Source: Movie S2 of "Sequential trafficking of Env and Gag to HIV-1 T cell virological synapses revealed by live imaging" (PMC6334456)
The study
The authors replaced the V1V2 domain of the HIV-1 envelope protein (Env) with superfolder GFP in a full-length HIV clone (NL4-3), and used it to film Env in transfected Jurkat T cells, including during contacts between HIV-expressing donor cells and non-expressing target cells.

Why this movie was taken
It is one example from long time-lapse imaging of Env-expressing cells, begun 5 h after transfection and run for about 30 h. Four panels show the same field: Env (green, sfGFP-tagged Env), Phase (phase contrast, all cells), RLT (the Env signal in a false-colour intensity lookup table) and Merge (Env over phase). Spinning disk confocal; 17 z steps over 25 µm, only the sharpest layers shown; one time point every 10 min, about 1 h in total. Many file frames are repeats or pauses. No clock is visible in the two frames seen. A white arrow added by the authors marks a site of interest. Scale bar length is not stated for the movie. The target cell type in this clip is not stated clearly.

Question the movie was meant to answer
Where is Env in an expressing cell when it touches another cell, and does its distribution change over time?

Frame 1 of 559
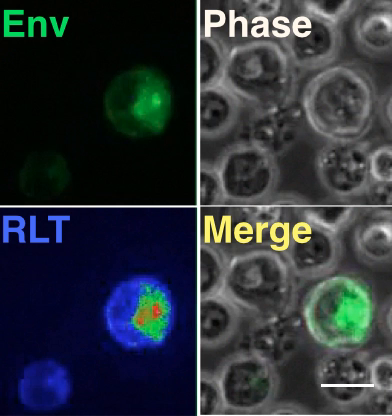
A Jurkat T cell transfected with full-length HIV-1 is making Env, the viral surface glycoprotein, among mostly non-expressing cells. From other work, Env is made and trimerised in the ER, cleaved by furin in the Golgi, and sent to the plasma membrane. Its gp41 tail then drives rapid endocytosis, so surface Env stays low while much of the protein lies in secretory and recycling compartments. When surface Env binds CD4 on a neighbour, the pair can form a virological synapse, where Env and Gag gather and virus crosses. Because sfGFP replaces V1V2, the signal follows Env itself in all these pools, and the film asks whether contact redistributes it.

At this moment the expressing cell holds most of its Env inside, packed into one side of the cytoplasm with two hot spots, which are probably Golgi or recycling compartments near the centrosome. The dim region opposite is probably the nucleus, and a faint rim suggests a smaller surface or cortical pool. A second cell expresses Env only weakly, as expected if transfected cells differ in plasmid dose or timing. Neighbours lie close to the bright cell, but no Env patch marks a junction, so the internal polarity cannot yet be attributed to contact.

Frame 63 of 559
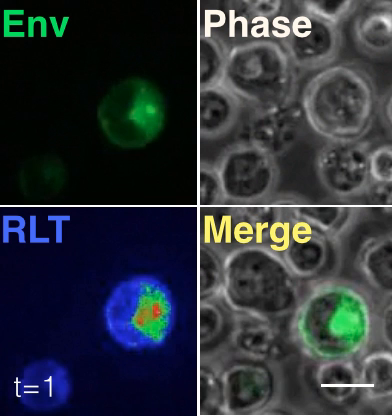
The expressing cell keeps most of its Env inside over what is probably one 10-min step, but the pool has become more compact. The mass that spread along one side, with a lobe reaching toward the edge, is now a rounder cluster beside the dim nuclear region, with weaker Env signal around it. This fits secretory or recycling membranes held near the centrosome by microtubule motors, their outlying parts drawn inward or turned as the cell moved by about a sixth of its diameter. Cell rotation or a different best-focus layer could give the same look. Only the Env and Merge panels have advanced, so the RLT map cannot confirm it yet.

The rim of Env is easier to follow around the cell, and one small focus now stands out on it, across the cell from the main pool, about 1.5 times as strong as the typical rim. It could be clustered surface Env or a vesicle just beneath the membrane. The large neighbour on the nuclear side has changed shape and now lies very close, but its nearest part does not face this focus, and the Env cluster still sits on the far side, so the approach has not visibly drawn either pool toward it.

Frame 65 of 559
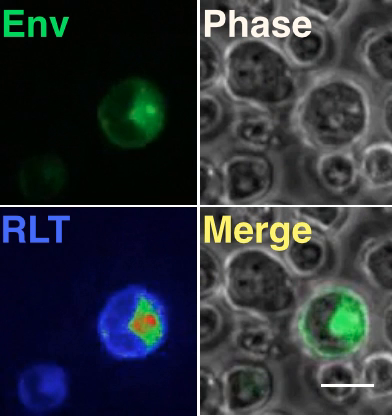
The remaining panels now reach the same time point, so this is the same roughly 10-min step, not a new one. The intensity map supports a tighter internal Env pool: the area of strong signal is about a fifth smaller, it has drawn back from the cell edge, and its two hot spots lie closer together. Those membranes are probably Golgi or recycling compartments gathering near the centrosome, though rotation or a focus change remains possible. The pool still tapers toward the dim, probably nuclear, region. The weak expresser has carried its Env mainly on one side at both time points, so such polarity may be the ordinary layout of these cells and need not depend on contact.

The RLT map also confirms the small Env focus on the rim across from the main pool. The large neighbour lies nearest to a different stretch of that rim, and the focus looks instead toward granular debris, so it is not evidence of a virological synapse.

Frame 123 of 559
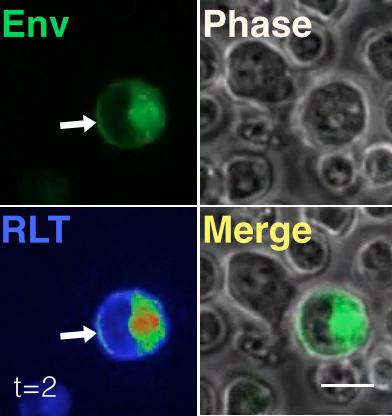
The expressing cell now carries a longer stretch of surface Env on the side of its large neighbour: the small focus at the arrowed site has been replaced by a thin arc spanning roughly 70 degrees of the rim, brightest at the same site. The RLT map puts this arc above most of the remaining rim, which a general gain in sharpness would not easily explain, though a different focal layer could contribute. The neighbour has elongated, and its tapered end lies very near part of the arc, so an early virological synapse is possible. CD4 could be trapping Env that diffuses in the membrane, recycling vesicles could be delivering it there, or an existing cluster could be spreading; without a CD4 or Gag marker, none is shown.

The match with the neighbour is incomplete. The rim opposite its broad body is the faintest on this side, about half the arc's peak, while the arc runs on past the taper toward open medium and debris. A small granular cell about as close on another side also faces only baseline Env. Nearness alone therefore does not predict where Env gathers.

The main internal pool stays on the far side of the dim, probably nuclear, region and looks broader, with its hot spots merged, so the tightening I described earlier has not continued. The Env, RLT and Merge panels have advanced, probably another 10 min, but Phase and the t=2 label lag.

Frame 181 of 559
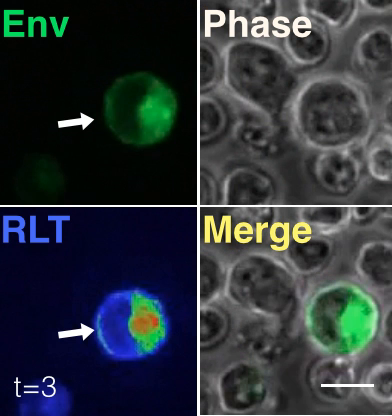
The expressing cell has moved away by about a seventh of its diameter, but a break in contact is not shown. Its large neighbour, in what is probably the next 10-min step, has drawn in much of its taper on the side toward the debris and become more oval, while its nearest edge is still only about a tenth of a cell diameter from the expressing cell, as before. The bright phase halo fills that distance, so touching membranes and a narrow gap look the same. Phase has only now caught up with the previous time point, so this reading rests on Merge.

Surface Env is still gathered on the side of the neighbour, but in a shorter patch of roughly 40 degrees, nearly as bright as the earlier arc. Its centre has moved along the rim toward the neighbour's broad side, and the internal pool has turned a little in the same direction, which fits some rotation of the cell. Part of the arc could also have spread by diffusion, been endocytosed or left the focal layer. RLT has not advanced, so its map cannot yet be used. No Env signal above background is evident in the neighbour to suggest transfer, and the internal pool stays on the far side of the probable nucleus.

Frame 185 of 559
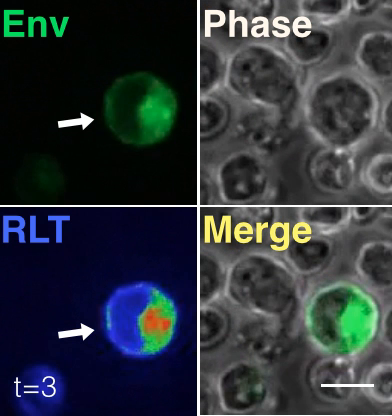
The expressing cell keeps a patch of Env on the edge facing its partner. The remaining panels have now caught up with the same roughly 10-min step, and RLT confirms that the long arc has become a shorter segment that is still stronger than most of the rim. The segment has also shifted along the rim in the direction the internal pool turned, though further than the pool did, so rotation explains only part of the change. Env at the arc's far end could have spread or undergone endocytosis while the part nearest the partner was kept or newly supplied. Neither CD4 nor Gag is labelled, and a focal shift could shorten the arc.

Phase shows the partner more oval, with only a faint strip of its taper left alongside the expressing cell and no measurable widening between them. The patch now lies squarely opposite the partner, a closer match than the earlier arc. The expressing cell also touches or nearly touches a smaller granular cell on another side, but the internal pool reaches part of that edge, so a small patch there could be hidden. The internal pool keeps two strong foci on the far side of the probable nucleus.

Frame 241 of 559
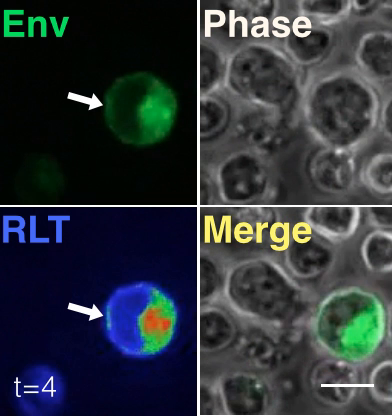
The expressing cell has moved a further seventh of its diameter away from its partner, and the internal Env pool has changed orientation. In what is probably the next 10-min step, visible so far only in Merge, the partner has not been left behind: it now narrows to a point aimed at the expressing cell, so the nearest distance has grown little, if at all. The pool, which filled the side opposite the partner, now forms a slanted band, with the dim, probably nuclear, region shifted with it. Nucleus and pool swinging together by about 20 degrees fit rotation of the whole cell, or of the nucleus and centrosome-linked membranes, better than new Env synthesis or trafficking, though a different focal layer could contribute. The pool still does not face the partner.

Faint irregular material lies around the partner's pointed end and spans part of the space between the cells. It could be a thin lamella, retraction fibres or a membrane tether holding the pair together, but also debris, and it carries no evident Env.

Env and RLT still show the previous time point, so the patch now arrowed is the same remnant I described before. Merge saturates too strongly to tell whether it has survived, dispersed or turned with the cell.

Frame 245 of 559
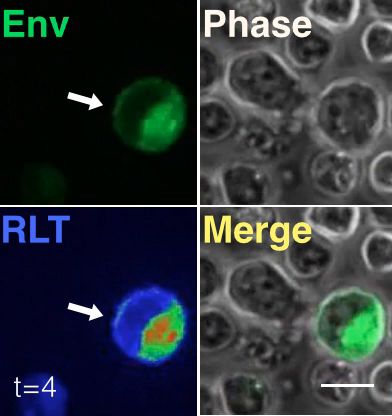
The expressing cell has probably rotated as a whole while shifting away from its partner, carrying its remaining surface Env with it. All panels now show the same roughly 10-min step. The Env patch has moved along the rim by about 20 degrees, in the same direction and by about the same angle as the internal pool, and the dim, probably nuclear, region has turned with them. Rotation of the nucleus and centrosome-linked membranes alone would not shift the patch, so whole-cell rotation now looks likelier than the internal turn I also considered.

RLT shows the patch weaker, now only slightly above the neighbouring rim. Its Env could be spreading in the membrane or undergoing endocytosis, although tilt out of focus could also dim it. The internal pool remains strong, with several foci on the side away from the partner, so the surface patch has faded without an obvious loss of the main Env store.

Phase confirms that the partner is drawn out to a point toward the expressing cell, with irregular, Env-free material around the tip. Contact may therefore have narrowed to a small area, or been lost only just, and loss of contact cannot be assumed as the cause of the fading.

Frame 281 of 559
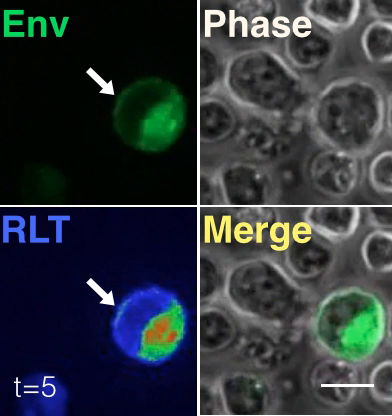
The expressing cell shows no new change in Env: the surface patch, the internal pool and the neighbouring cells are all as they were, and only the authors' arrow and the time label (now t=5) have moved. This is therefore the same time point held on screen, and it cannot be read as Env staying stable at the surface for another 10 min.

The arrow now marks the weak Env segment further along the rim, still roughly on the side of the partner, where RLT shows it only slightly above its surroundings. The authors apparently follow this as the same patch, which agrees with my reading that whole-cell rotation carried it there. That remains an inference, because with 10 min between images the old patch could instead have dispersed or been endocytosed while another Env cluster formed nearby.

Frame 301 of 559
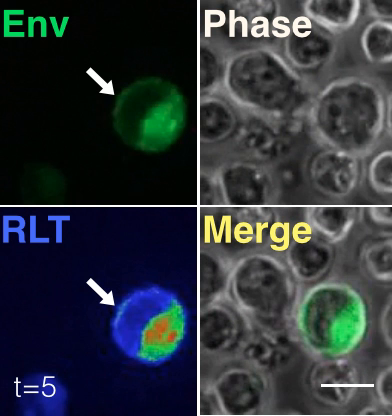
The expressing cell has moved back toward its partner by about a quarter of its diameter, the largest step so far. In what is probably the next 10-min step, visible so far only in Merge, nearby cells show no matching shift, which points to its own movement, or a pull from a remaining link, more than field drift. The partner has withdrawn the point it was aiming at the expressing cell: it is rounded on its upper side and now narrows toward the debris instead. The pair are thus close again mainly because the expressing cell returned as the partner's extension shortened, and it is not clear that they ever fully lost touch.

Env is visible along the expressing cell's edge nearest the partner, but saturation in Merge prevents comparison with the rest of the rim, so a renewed surface patch is unproven. The internal pool stays on the far side of the dim, probably nuclear, region and has turned only slightly, so the main Env store still does not face the partner. The arrowed segment in Env and RLT still belongs to the previous time point.

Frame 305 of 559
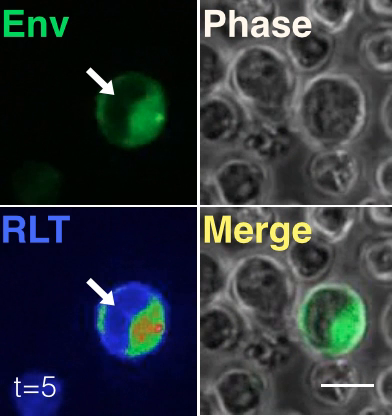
The expressing cell has gained a stronger Env arc on the edge facing its partner as it moves back. All panels now show the same roughly 10-min step. RLT puts this arc clearly above most of the rim, and its peak is nearly half as strong again as the weak segment seen before and about a quarter above the first arc. Phase shows only the narrow halo between the cells, with the arc matching the stretch of edge opposite the partner's narrowing lower part.

Surface Env has weakened as the expressing cell shifted away and risen as it returned, which makes a contact-linked response more plausible, although close contact was never clearly broken. CD4 could be trapping mobile Env, or recycling vesicles could be adding to a surviving cluster. Rotation within the image plane does not explain it: the arc's centre lies about 20 degrees back along the rim while the internal pool has barely turned, and the arc is brighter. The patch might still have tilted back into focus.

The internal pool remains on the opposite side, now with one intense focus near the far edge, probably a recycling compartment or a peripheral cluster. The main store therefore still does not turn toward the partner.

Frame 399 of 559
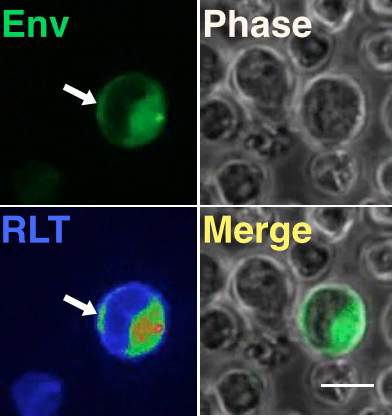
The expressing cell and its partner show no new change: the facing Env arc, the internal pool and the narrow halo between them are as before, because this is one time point held on screen. The label, now removed, had advanced to t=6, confirming that the renewed approach belongs to a new 10-min step, but the hold says nothing about how long the arc lasts.

The authors' arrow now marks that arc, so they apparently treat surface Env on the partner-facing edge as the site to follow. An old cluster simply carried back by rotation fits poorly, because the internal pool did not turn back with it; newly gathered Env, or a cluster tilted back into focus, remain open since the intervening minutes were not imaged. Ten minutes is ample for renewal: at established synapses, bleached Env recovers with a half-time within about 2-3 min (PMC8781834). The arc stays well below the internal pool in RLT, so only a small share of the cell's Env is polarised toward the partner, which still shows no evident Env of its own to suggest transfer.

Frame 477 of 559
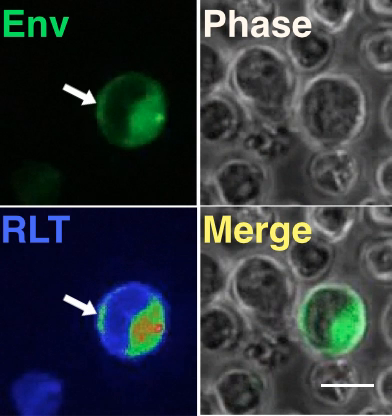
The expressing cell and its partner show no visible change: the partner-facing Env arc, the internal pool and the narrow halo between them are all as before. This is still the same held time point, so it says nothing about how long surface Env stays clustered or whether the contact matures.

The held view offers little internal control. A smaller granular cell lies against or very near another part of the expressing cell's edge, but the internal pool now fills most of that edge with Env signal at least as strong as the arc, so a surface patch there could not be seen. The earlier image at t=3 was fairer: the small cell was about as close, the pool reached less of that edge, and the rim facing it was at baseline. Env enrichment may therefore need more than closeness, perhaps CD4 on the partner or a pre-existing surface cluster, though the small cell's granular look suggests it may be unhealthy.

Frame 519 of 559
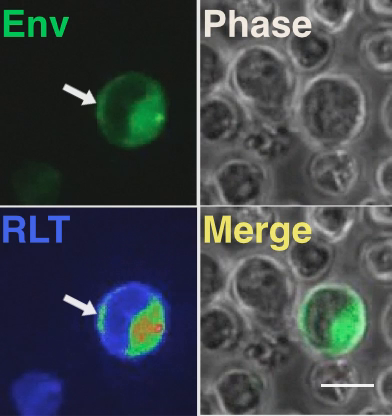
The expressing cell and its partner show no biological change: the partner-facing Env arc, the internal pool with its intense peripheral focus, and the narrow halo between the cells are all still those of the held t=6 time point. The slight loss of contrast affects the background, the lettering and the arrow as well as the cells, so it is an editing fade and not Env loss or bleaching.

The imaged sequence therefore seems to end with surface Env enriched toward the partner while most Env remains inside on the opposite side. Across the series surface Env shortened and weakened as the expressing cell shifted away and strengthened as it returned, which fits reversible gathering of a small surface pool, perhaps by CD4. With one cell pair, 10-min gaps, evident rotation and no point at which contact was clearly made or lost, that link remains a correlation, and the movie shows neither a mature virological synapse nor Env transfer.

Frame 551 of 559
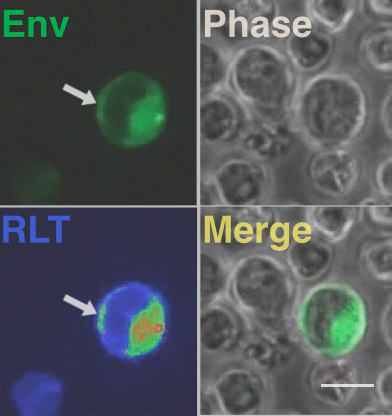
The expressing cell and its partner show no biological change: the partner-facing Env arc, the internal pool and the narrow halo between the cells are still those of the held t=6 time point. The editing fade has only deepened, washing out lettering and arrow along with the cells, so the paler Env signal does not report bleaching, endocytosis or loss of the protein.

The recorded cell is therefore left with a small share of its Env at the edge nearest the partner and most of it in internal compartments on the opposite side, past the probable nucleus. Whether the arc would have matured into a virological synapse, or shortened and weakened again like the first arc, cannot be read from this clip. Deciding whether CD4 gathers Env there would need labelled CD4 or Gag, a partner lacking CD4 for comparison, membrane labels to show true contact, and imaging fast enough to separate recruitment from cell rotation.

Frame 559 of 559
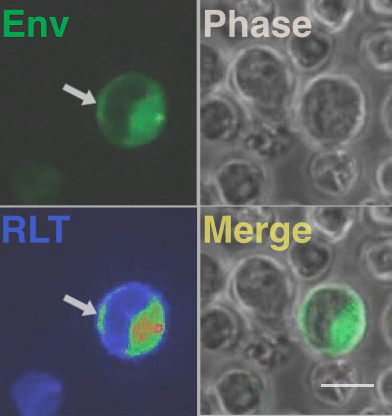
The expressing cell and its partner show no biological change: this is still the held t=6 time point, with Env in an arc on the partner-facing edge and in the larger internal pool opposite. The slight further paling belongs to the editing fade, so it does not report Env turnover.

For the question the movie was meant to answer, this one cell suggests that its two Env pools behave differently. The surface pool was remodelled between 10-min images, weakest when the expressing cell lay furthest from its partner and strongest after it returned, whereas the internal pool changed shape and orientation but never visibly turned toward the partner. In other work, binding of the adhesion receptor LFA-1 can turn the centrosome and internal Env toward a contact (PMC5068534); that turn is not seen here. Any Env gathered at the contact could therefore have come from the membrane itself or from small recycling vesicles, without the main store relocating. The film cannot separate these routes, or exclude a lasting surface cluster moved by rotation and changes of focus.

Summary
HIV-1 Env is known from other work to pass through the ER and Golgi to the plasma membrane and to be endocytosed rapidly, which keeps its surface level low (PMC9415270, PMC8781834). The bright T cell fits this: throughout, most Env lies inside, beside the probable nucleus, probably in Golgi or recycling membranes, with only a faint rim. Taking the first image as 0 min, the internal pool looked more compact at about 10 min, with a small Env focus on the opposite rim. By about 20 min that focus had become an arc of roughly 70 degrees, partly opposite the tapered end of a large neighbour. At about 30 min the expressing cell had shifted away a little, though the neighbour's edge stayed very close, and the arc had shortened to about 40 degrees opposite the neighbour. At about 40 min it had shifted again, the neighbour was drawn to a point toward it, and a weaker patch had moved about 20 degrees along the rim together with the internal pool, suggesting whole-cell rotation. At about 50 min the cell had moved back a quarter of its diameter and the facing arc was the strongest of the series. Later frames hold and fade this image.

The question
The movie answers it partly. While the cells lie close, Env is in two places: a large internal pool on the far side from the partner and a smaller arc on the partner's side. The distribution does change: the arc is long at about 20 min (frame 123), shorter at 30 min (frame 185), weaker and displaced at 40 min (frames 245 and 281), and strongest at 50 min (frames 305 and 399). The internal pool changes shape and orientation without turning to the partner. Whether contact causes the arc is unresolved. The phase halo hides whether membranes touch, so contact was never clearly made or lost. At 20 min the rim opposite the partner's broad side was faint and the arc ran on past the partner. There is one pair, rotation and focus can mimic redistribution, and CD4 and Gag are not shown.

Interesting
1. A surface Env patch is present in every image from 20 to 50 min. Between 30 and 40 min it moved with the internal pool, as a rotating cell would carry it; by 50 min it had shifted back and brightened while the pool barely turned, so in-plane rotation alone cannot explain it. It need not be the same molecules: at established synapses Env recovers within minutes of bleaching whereas Gag does not, which argues against a patch held mainly by a Gag lattice or fixed CD4 binding (PMC8781834). Confidence is moderate for persistence, low for the mechanism. Test with labelled Gag, bleaching of the patch, Env tail mutants and full-volume imaging every few seconds.

2. The main Env store stays opposite the partner throughout. Movie S4 of the same study shows a similar layout, with Env puncta at the contact and the main pool on the far side of the donor. In other work LFA-1 engagement turns the centrosome and internal Env toward the contact (PMC5068534), so that step may come later or be missing here. Surface polarity may not need it, at least early on. I am fairly sure of the position, less sure of its meaning. Test with centrosome and Golgi markers during long contacts, and by photoactivating the internal or surface Env pool.

3. At about 20 min a smaller granular cell lay about as close as the partner, yet the rim facing it held only baseline Env. Closeness alone may be insufficient, perhaps because that cell lacks CD4 or is unhealthy. Confidence is low, and the 40- and 50-min images cannot test it because the internal pool then covers that edge. Test with CD4-positive and CD4-negative partners, CD4-blocking antibody and a viability dye.

